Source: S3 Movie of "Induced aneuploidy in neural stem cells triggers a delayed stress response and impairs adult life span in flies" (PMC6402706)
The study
The authors built a genetic tool in Drosophila melanogaster that removes cohesin, the complex holding sister chromatids together, for a short time and then restores it. A heat shock (37 °C, 45 min) induces TEV protease, which cuts a cleavable RAD21 subunit, and also Gal4, which drives a TEV-resistant RAD21 slightly later. Dividing cells that enter mitosis without cohesin missegregate chromosomes and become aneuploid. The authors then follow the animals through development.

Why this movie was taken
It shows adults that were heat-shocked as larvae at 72 h after egg laying (AEL), filmed hours after eclosion according to the opening title card. It appears to be ordinary light imaging of whole flies in a dish, with no fluorescent marker shown. The title card is overlaid on the dish view; the last frame is a single view with three flies. Frame interval, playback speed and scale are not given. It is unsure whether any control flies appear; no label seen names one.

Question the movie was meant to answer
What do these adults look like, and how do they behave in the dish?

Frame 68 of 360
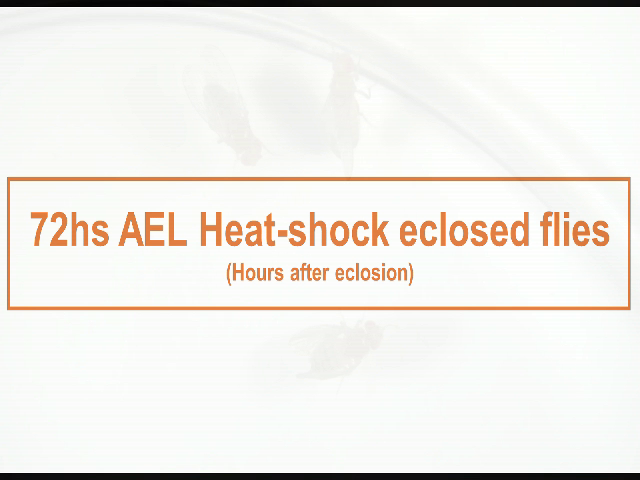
These are adult flies built largely from cells that were still dividing when cohesin was cut. At 72 h AEL, around the start of the third larval instar, most larval tissues grow by endoreplication without mitosis. The imaginal discs, which will make the eyes, legs, wings and body wall, and the neuroblasts, which make adult neurons, are proliferating. Cohesin normally holds sister chromatids together until anaphase, so cells that enter mitosis without it scatter their chromosomes at random; the TEV-resistant RAD21 then restores cohesion but cannot correct the karyotypes already produced. In other work, disc epithelia clear many aneuploid cells by apoptosis and replace them through compensatory proliferation, whereas damage to neural lineages can leave lasting gaps in brain circuits. The adult reads out both: body form reports disc recovery, while standing, walking and righting test the nervous system, along with muscles and joints.

At least three animals have completed metamorphosis and emerged, as the title card states. Through the fading card, they show recognisable heads and bodies; legs project from the one at the dish wall, and its wings seem to extend past the abdomen. Gross patterning therefore survived. The lower fly may be lying tilted, but one veiled frame cannot separate abnormal posture from a passing pose, or show whether coordination is impaired.

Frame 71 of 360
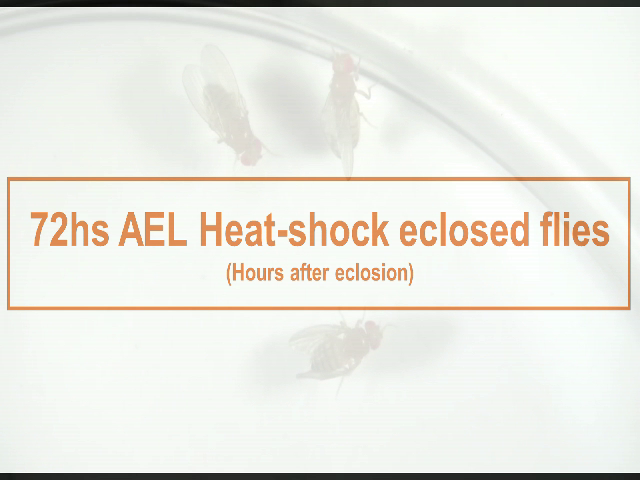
The flies show no change of posture over this short interval, and they probably could not: the view beneath the thinning title card behaves as a held still, so its stillness says nothing about paralysis.

Their anatomy is now easier to judge. The fly beside the wall fly carries two broad, transparent wings reaching past the abdomen; the wall fly has one long wing, while the other seems to end sooner and is still too veiled to judge. Pigmented eyes and jointed legs are visible. The wing, eye and leg discs therefore still built recognisable organs, as expected if surviving cells replaced many of those lost, although finer defects would not show here. The extended wings also say something about the nervous system: in normal flies, bursicon-releasing neurons control wing extension after eclosion (PMC6936260), along with pumping of haemolymph. That programme probably worked in the fly with two broad wings, but it does not test walking or balance circuits.

The lower fly does appear tilted onto its side, with legs projecting on both sides of its body; whether it can right itself remains open.

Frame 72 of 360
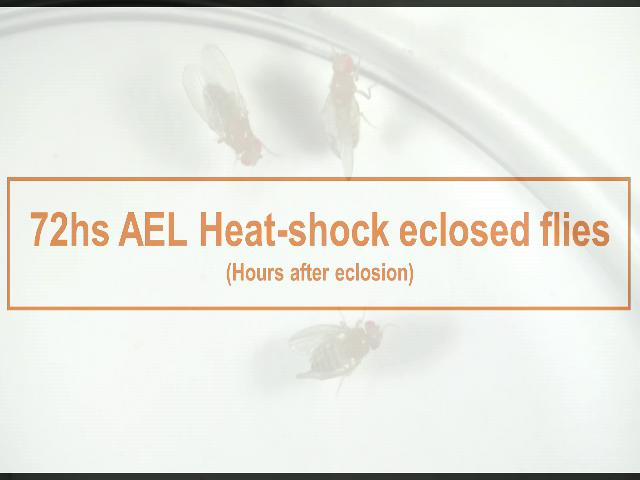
The flies did nothing detectable over this single-frame step: heads, legs and wings keep the same positions in all three animals. The view beneath the title card behaves as a held still, so it cannot test walking or righting and adds no evidence for paralysis.

The lower fly can be read a little better as the veil thins. At least one of its wings is also broad and flat, held away from the abdomen, so wing expansion probably succeeded in this animal too. Its abdomen looks segmented, suggesting that the abdominal histoblasts, which stay quiescent through larval life and proliferate after pupariation (PMC4538364), built adult cuticle. Those cells may have largely escaped the error-prone mitoses, unlike discs and neuroblasts. Its sideways tilt persists, but weak postural control and a passing pose remain equally possible.

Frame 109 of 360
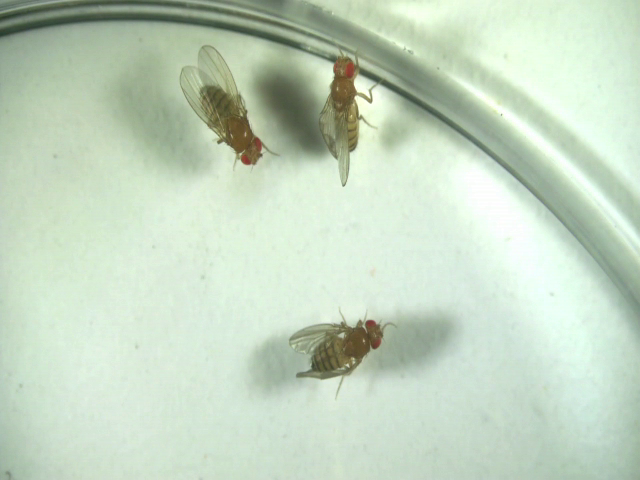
The lower fly can pull on the dish with one leg, but it does not walk. Once the title card has gone, it throws the leg far out beside its head; as the leg bends, the head and thorax are drawn toward the foot by about a twentieth of a body length, then spring back in a single frame when the leg folds. The foot slides in much farther than the body advances, so its grip is partial. The fly at the wall turns its head, shifts a foreleg and slips back slightly. Leg motor neurons, muscles and joints therefore still work at least in part, which argues against complete paralysis. In other work, most leg motor neurons are born during larval life, the bulk of them from one neuroblast lineage that is still producing them at 48 and 96 h after hatching (PMC2737123), so a cohesin cut at 72 h AEL could strike this lineage and later-born interneurons. A pull that no other leg follows could reflect poor coordination, but resting or searching flies might do the same.

Bristled, banded bodies and intact-looking eyes support good disc recovery. The lower fly now looks back-up, with both eyes and its dorsal abdomen showing, so the earlier sideways tilt was probably a misreading; its splayed wings, one narrowed or folded, may instead signal abnormal wing posture.

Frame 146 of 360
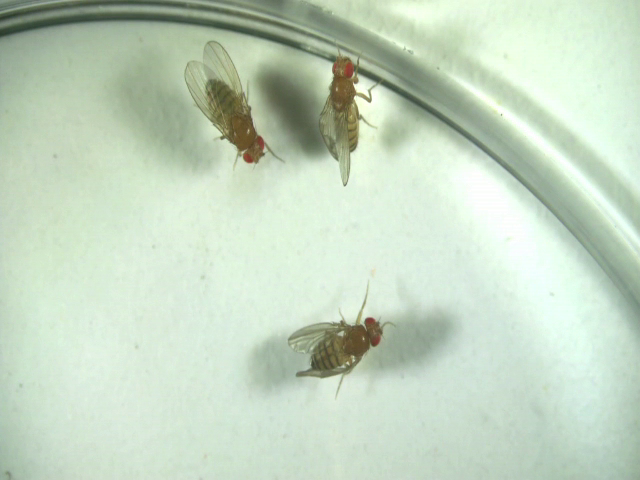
The lower fly drives one leg through repeated reaches that tug the body but never become a step. The leg, probably a foreleg, stretches out beside the head, bends and folds back, then extends again in smaller and larger reaches, ending stretched out. During the larger reaches the thorax and head are drawn toward the foot by about a twentieth of a body length, then snap back as the leg folds. Its motor neurons can therefore alternate and produce force, so the failure to walk is not simple paralysis of that limb. In normal walking flies, circuits in the ventral nerve cord couple the legs into alternating tripods; here the leg behind it and those on the opposite side take no step, so every gain is lost. Faulty coupling or sensory feedback from damaged neural lineages would fit, but so would a foot that loses its hold on a smooth dish.

The fly beside the wall fly pivots slightly, and a hind leg comes into view along its abdomen, yet it gains almost no ground. The wall fly slips back further, its abdomen and long wing swinging aside, then recovers part of the distance. The lower fly's wings stay splayed, one of them narrowed, making a passing wing flick less likely than a lasting posture or structural defect.

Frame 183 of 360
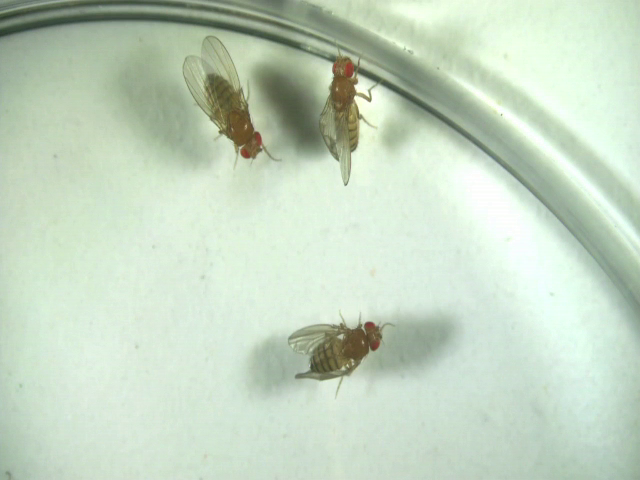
The lower fly's nervous system is driving one leg through a repeating cycle that pulls the body without carrying it forward. The foreleg starts extended beside the head, folds partly and reaches again, sweeps backward while still long, then folds against the thorax; it shoots forward again, sweeps back and ends folded. Three times the bending leg draws the thorax toward the foot by several hundredths of a body length, and three times the body springs back when the leg lets go. Reach, pull and release resemble a step's swing and power stroke more than purely unloaded searching. Rhythm-generating circuits for this leg, probably in the ventral nerve cord, therefore seem to work, along with its motor neurons and muscles.

What is missing is lasting propulsion: the leg behind and the visible leg opposite do not step, so the body is pulled against them and returns. Lost coupling between legs, or faulty load sensing after damage to neural lineages, could explain this, but so could a foot that slips on the dish.

The fly beside the wall fly slides backward by about a twentieth of its length without clear stepping, and the wall fly holds its pose. The lower fly's wings remain splayed throughout, again favouring a lasting defect over a flick.

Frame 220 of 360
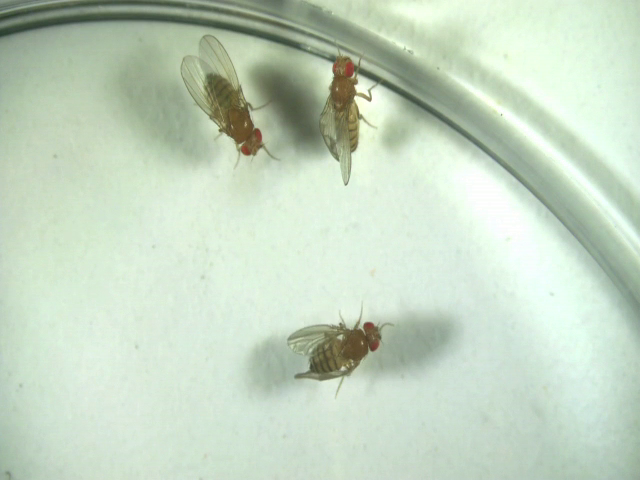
The lower fly keeps driving the same foreleg, but the movement is less regular than a stepping cycle. The leg shoots forward past the head, bends, then swings out to the side and lingers there, shortening, lengthening and shortening again without folding fully. The body follows: the thorax is first drawn forward as the leg bends, then sideways toward the foot, and near the end it is hauled about a fifteenth of a body length before jerking back as the leg shortens. This limb can therefore load and pull, but the direction of pull changes from reach to reach, which fits poorly patterned output or a search for better purchase as well as a walking rhythm. The other visible legs do not step, so the effort produces no lasting travel.

The fly beside the wall fly also moves a leg, lifting it alongside its abdomen and ending with it stretched out sideways, while its body slips back only slightly. Single-leg activity without travel is therefore not peculiar to one animal. A shared deficit in leg coordination, perhaps from damaged neural lineages, is plausible, though poor grip could give the same result. The wall fly stays essentially still.

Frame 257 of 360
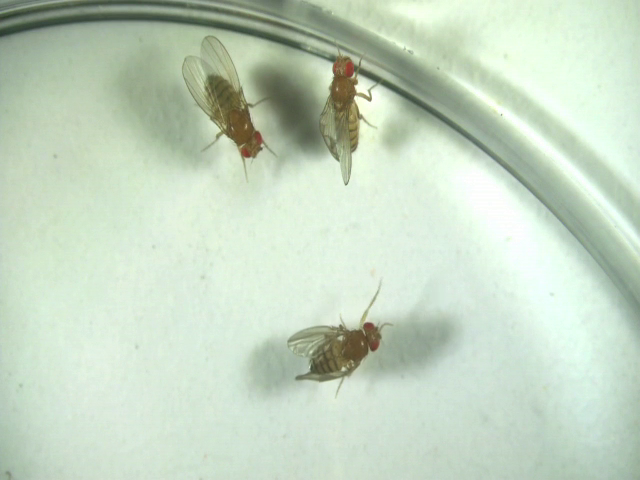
The lower fly is still cycling one foreleg without walking. The leg folds close to the thorax, reaches forward with a bent joint, shortens, reaches out to the side, draws back partway, then straightens beyond the head. The forward reach takes hold for a moment, drawing the body toward the foot by about a twentieth of its length before it springs back; the later sideways reaches shift the thorax much less. Reach, direction and pull thus vary from cycle to cycle, which favours searching or poorly patterned motor output over a regular stepping rhythm. The other visible legs barely move, so the leg gains only passing purchase and is not recruited with the rest.

The fly beside the wall fly now moves two legs in turn: it stretches a foreleg past its head and holds it there, then a leg further back on the same side swings out. Its circuits can therefore engage more than one leg, but the body advances barely, if at all. Weak coupling between legs after neuroblast damage remains plausible; hesitant repositioning or poor grip would look similar. The wall fly stays still.

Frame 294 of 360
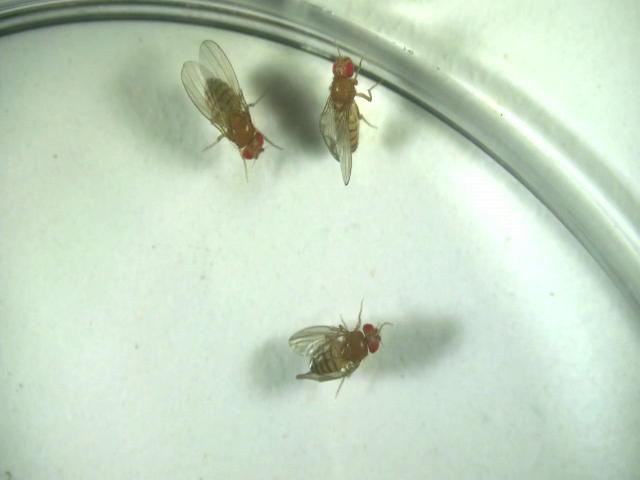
The lower fly still drives a single foreleg without recruiting the others. Its forward reach first pulls the thorax about a twentieth of a body length toward the foot, and the body springs back as the leg folds. After that the leg straightens out to the side, swings back with a bend, shortens, extends again and ends partly drawn in, with little further movement of the thorax. Flexor and extensor motor neurons have now kept alternating over much of the movie, so weakness or fatigue of this limb is unlikely to explain the lack of walking.

In stick insects, a leg without ground contact repeats searching movements, whereas load signals from contact favour stepping (PMC5704076). The later reaches, which hardly move the body, look more like such a search. Lost contact feedback or its central processing, perhaps from damaged neural lineages, could keep it going, but so could a slippery dish.

The fly beside the wall fly edges forward by a few hundredths of its length soon after its two leg movements, then keeps its legs almost fixed. The replaced legs may therefore have borne some load, but the advance does not build into walking. The wall fly remains still.

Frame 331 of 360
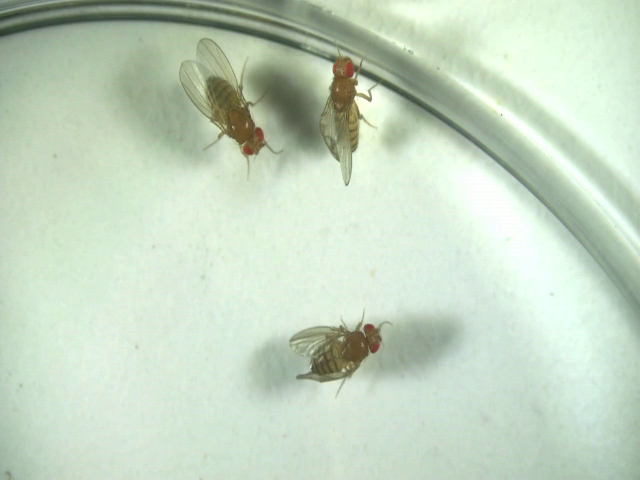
The fly beside the wall fly repositions a hind leg but does not turn the movement into a step. The leg swings out early beside the abdomen, on the side facing the wall fly, and stays extended backward to the end, while the other legs keep roughly the same stance and the head and thorax drop back by a few hundredths of a body length. Its motor neurons can therefore hold a new limb posture, yet no sequence passes to neighbouring legs. Weak inter-leg coupling after neuroblast damage would fit; so would a simple bracing adjustment.

The lower fly continues its one-leg reaching: the limb bends, folds in, shoots out, shortens, reaches furthest, then draws back. Two of these forward reaches again tug the thorax toward the foot, and each time it springs back as the leg shortens. Another slender appendage projects in front of its head, so the limb I called a foreleg could be a middle leg. The wall fly stays still. Sustained activity without travel in two animals makes a coordination deficit likelier, but without controls on this dish, poor grip remains possible.

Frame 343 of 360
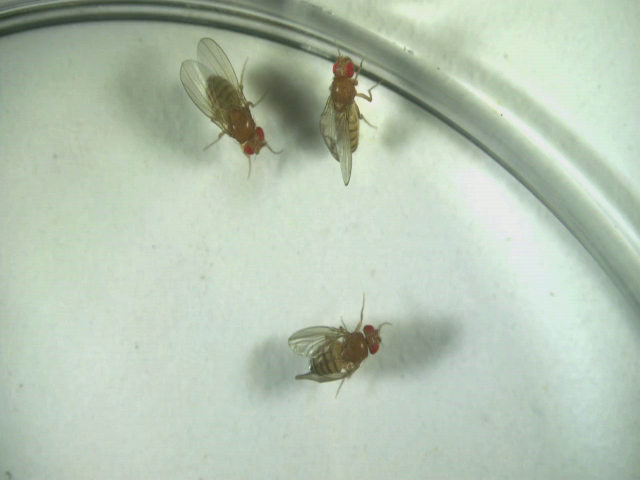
The lower fly's motor system makes one fast reach and then switches to holding. The leg is drawn in at first, shoots out to its longest reach within about two frames, eases back slightly and stays extended to the end. Extensor motor neurons can therefore sustain a posture as well as drive a brief burst, which again argues against weakness in this limb. In walking flies, a planted leg normally gives way to a power stroke that moves the body. Here the thorax and the other visible legs stay put, so the leg either found no grip or its output is not linked to the rest. Disrupted circuits from damaged neuroblast lineages remain a guess, and a pause in searching would look the same.

The two flies by the wall keep their footing and stance. All three animals remain upright, so basic postural support persists even though none walks.

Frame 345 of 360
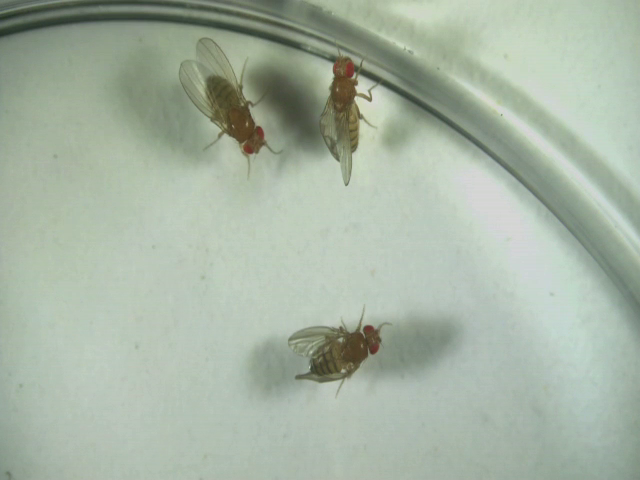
The lower fly's leg is ending its hold and beginning to draw back in. The tip retreats slightly in the first frame and clearly more in the second, while the leg still points out beside the head, so flexor drive is probably taking over from extensor drive. The hold I described in the last note was therefore a brief pause within the reaching cycle rather than a lasting switch to posture.

If the foot had been planted, shortening the leg would tend to pull the thorax toward it. The thorax and the other visible legs stay where they are, so this foot probably slides or is lifted clear of the dish. That fits an unloaded searching movement, but does not show whether poor grip or damaged circuits prevents propulsion. The two flies by the wall keep their stance, which over two frames says nothing new about their ability to walk.

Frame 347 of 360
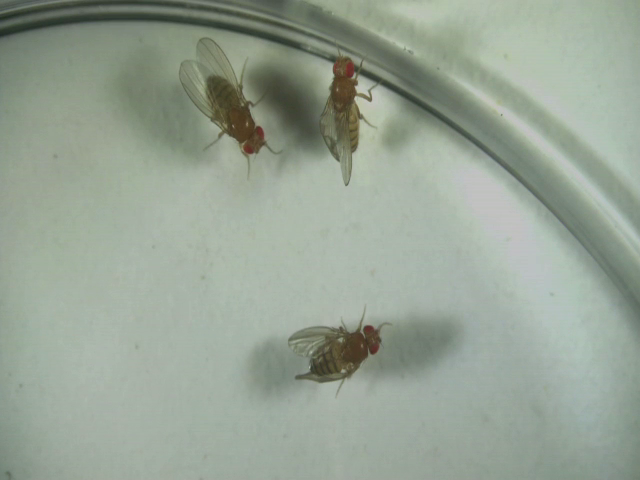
The lower fly has stopped withdrawing its leg: the limb stays out beside the head, with no more than a trace of movement at the tip. The retreat in my last note was therefore a partial adjustment, so far without full flexion. Flexor and extensor drive may be holding the joint at an intermediate angle, or the leg may be resting on a foothold. The thorax and other legs are still, as are the two flies by the wall, so two frames add nothing on walking ability.

The wall fly's two wings differ. One is long and flat, but the other looks creased and seems to end near the abdomen's tip. Incomplete expansion or a disc-derived defect could explain this, although a tilted wing seen partly edge-on would look similar.

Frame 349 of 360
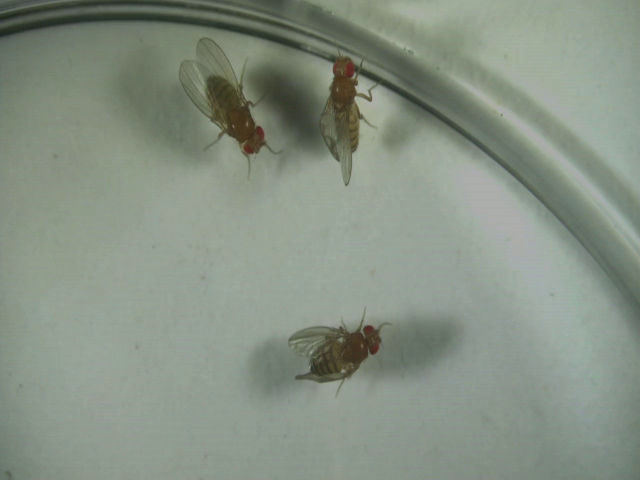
The flies hold their postures over these two frames, and the lower fly's leg stays extended beside its head with no movement beyond a trace at the tip. The pause from the last note therefore continues: steady muscle tone or a resting foothold could each hold the joint, and neither the thorax nor the other legs move to tell them apart. So short a stillness adds nothing for or against a coordination deficit.

The wall fly's shorter wing keeps its creased, dark-edged outline near the abdomen's tip, while the other wing lies long and smooth over the back. A fixed fold would fit incomplete expansion after eclosion or a local defect left by cell loss in that wing disc. Because the fly has not shifted its wing, however, a tilted or tucked blade still cannot be excluded, and handling damage could look similar.

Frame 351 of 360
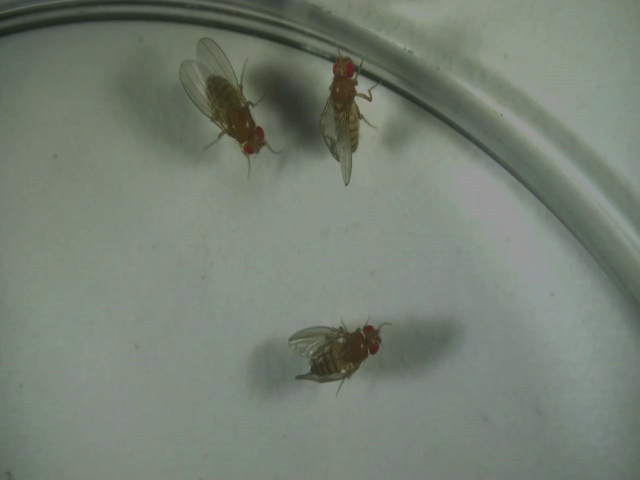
The lower fly ends its pause with a fast flexion. The leg is still stretched out beside the head through the first frame step, then within the next single step it is drawn in so that only a short stub shows near the eye. The whole view dims slightly, but other equally thin legs stay visible, so the limb has really moved. Flexor motor neurons have probably fired in a burst after the extended hold, making that hold another pause within the reaching cycle.

The thorax does not move toward the foot as the leg shortens. A firmly gripping foot should have pulled the body or resisted, so the resting foothold I allowed for in the last two notes is now less likely. The retraction fits an unloaded searching limb, whether from poor grip or from circuits that fail to turn reaching into stepping. The other two flies hold their stance.

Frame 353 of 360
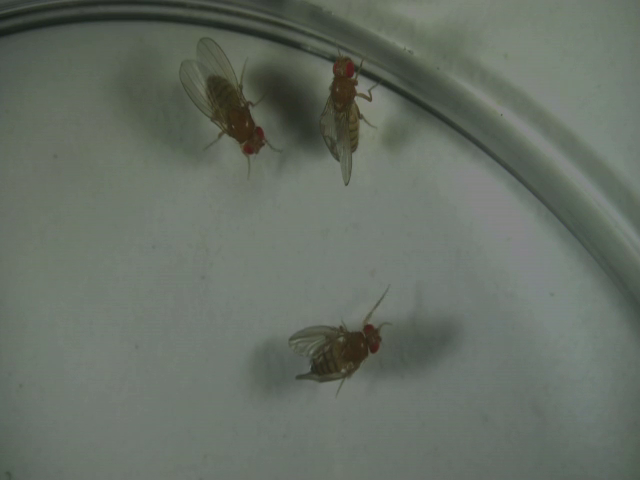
The lower fly reverses its leg almost at once: the limb shoots from its drawn-in stub to nearly full reach within a single frame step, then straightens and swings slightly toward the head in the next. Extensor drive has therefore probably followed the flexor burst with hardly a pause. Here the folded phase is brief, whereas the preceding extended phase lasted several frames. The end of the leg is curved at first and straight a frame later, perhaps because the flexible tarsus lags behind the faster proximal joints or is then pulled straight by its tendon.

The head and thorax hold still as the leg shoots out, then edge toward the foot by about a hundredth of a body length. The outward stroke therefore looks unloaded, though the foot may be starting to catch. The reversal shows that the limb's motor output is quick, but not whether damaged circuits or poor grip prevent stepping. The two flies by the wall hold their stance.

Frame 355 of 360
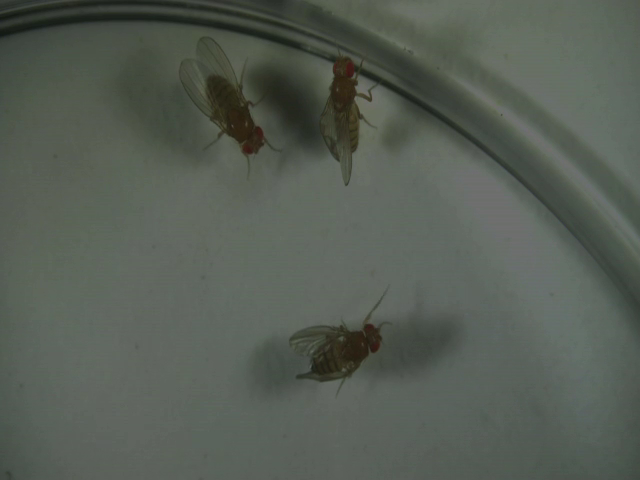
The lower fly has gone back to holding its leg out: after the fast extension in my last note, the limb stays near full reach beside the head, with no more than a trace of movement at its tip. This repeats the earlier sequence of a quick reach followed by a pause, and supports the idea that the extended phase outlasts the folded one. The head and thorax creep toward the foot by about another hundredth of a body length, while the other visible legs stay still. Light contact with the dish, with the leg beginning to take load, is therefore a little likelier than stiffness or muscle tone alone, but no full power stroke has followed so far.

The two flies by the wall also keep their stance, and the wall fly's creased wing is unchanged. The dimming of the whole view is probably the clip fading out, not a change in the animals. Two quiet frames do not help separate damaged circuits from poor grip.

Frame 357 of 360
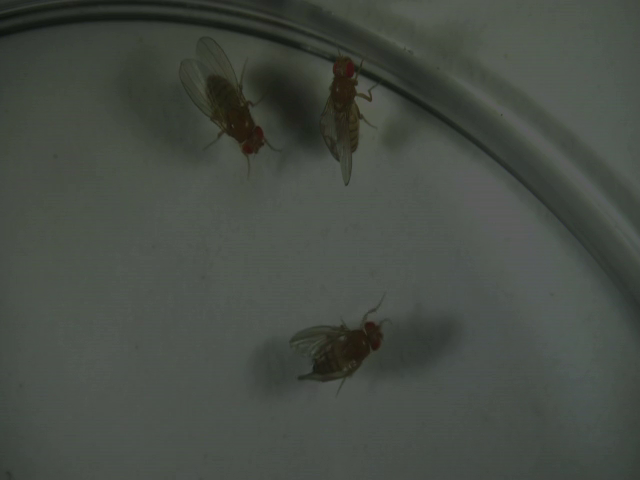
The lower fly's flexor motor neurons are probably starting to bend the leg again after another short hold, and this time the body follows. The limb stays straight and fully out through the first frame step, then in the second its tip draws back slightly and a clear bend appears partway along it. Over the same two steps the head and thorax are drawn forward toward the foot by about a fiftieth of a body length. The leg is still outside the head's outline, so this is a partial flexion, much gentler than the one-step collapse to a stub a few frames ago, which left the body where it was. Successive withdrawals therefore differ in speed, depth and load, which fits searching or variable motor output better than a fixed stepping rhythm.

The foot seems to grip at least in part, yet no other visible leg steps to keep the ground gained. That still does not tell poor grip from damaged sensory or motor circuits. The two flies by the wall hold their stance.

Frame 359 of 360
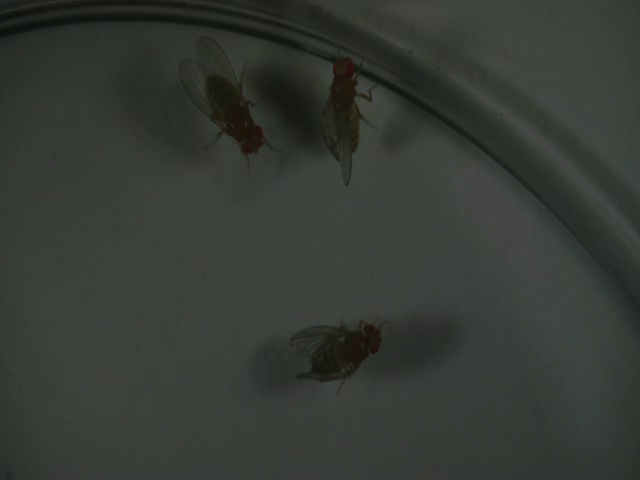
The lower fly completes the flexion that began in the last note, and its body lets go with it. Its leg first bends more sharply and shortens beside the head while the thorax is drawn a little further forward; then the leg folds until only a small stub remains near the eye, and the thorax snaps back by about three hundredths of a body length. The partial withdrawal I described was therefore the start of a full one, so I made too much of a difference in depth. It still takes about three frame steps rather than one, which points to graded or staged flexor drive. The clip is fading, but the equally thin leg on the fly's other side stays visible, so the fold is real.

The forward creep and recoil fit a loaded leg whose foot then slips or lifts while the other legs keep their places. The movie ends with this fly tugging with one leg without travel and the two by the wall holding their stance. That fits impaired coordination, perhaps from aneuploid neural lineages, but without control flies poor grip cannot be excluded.

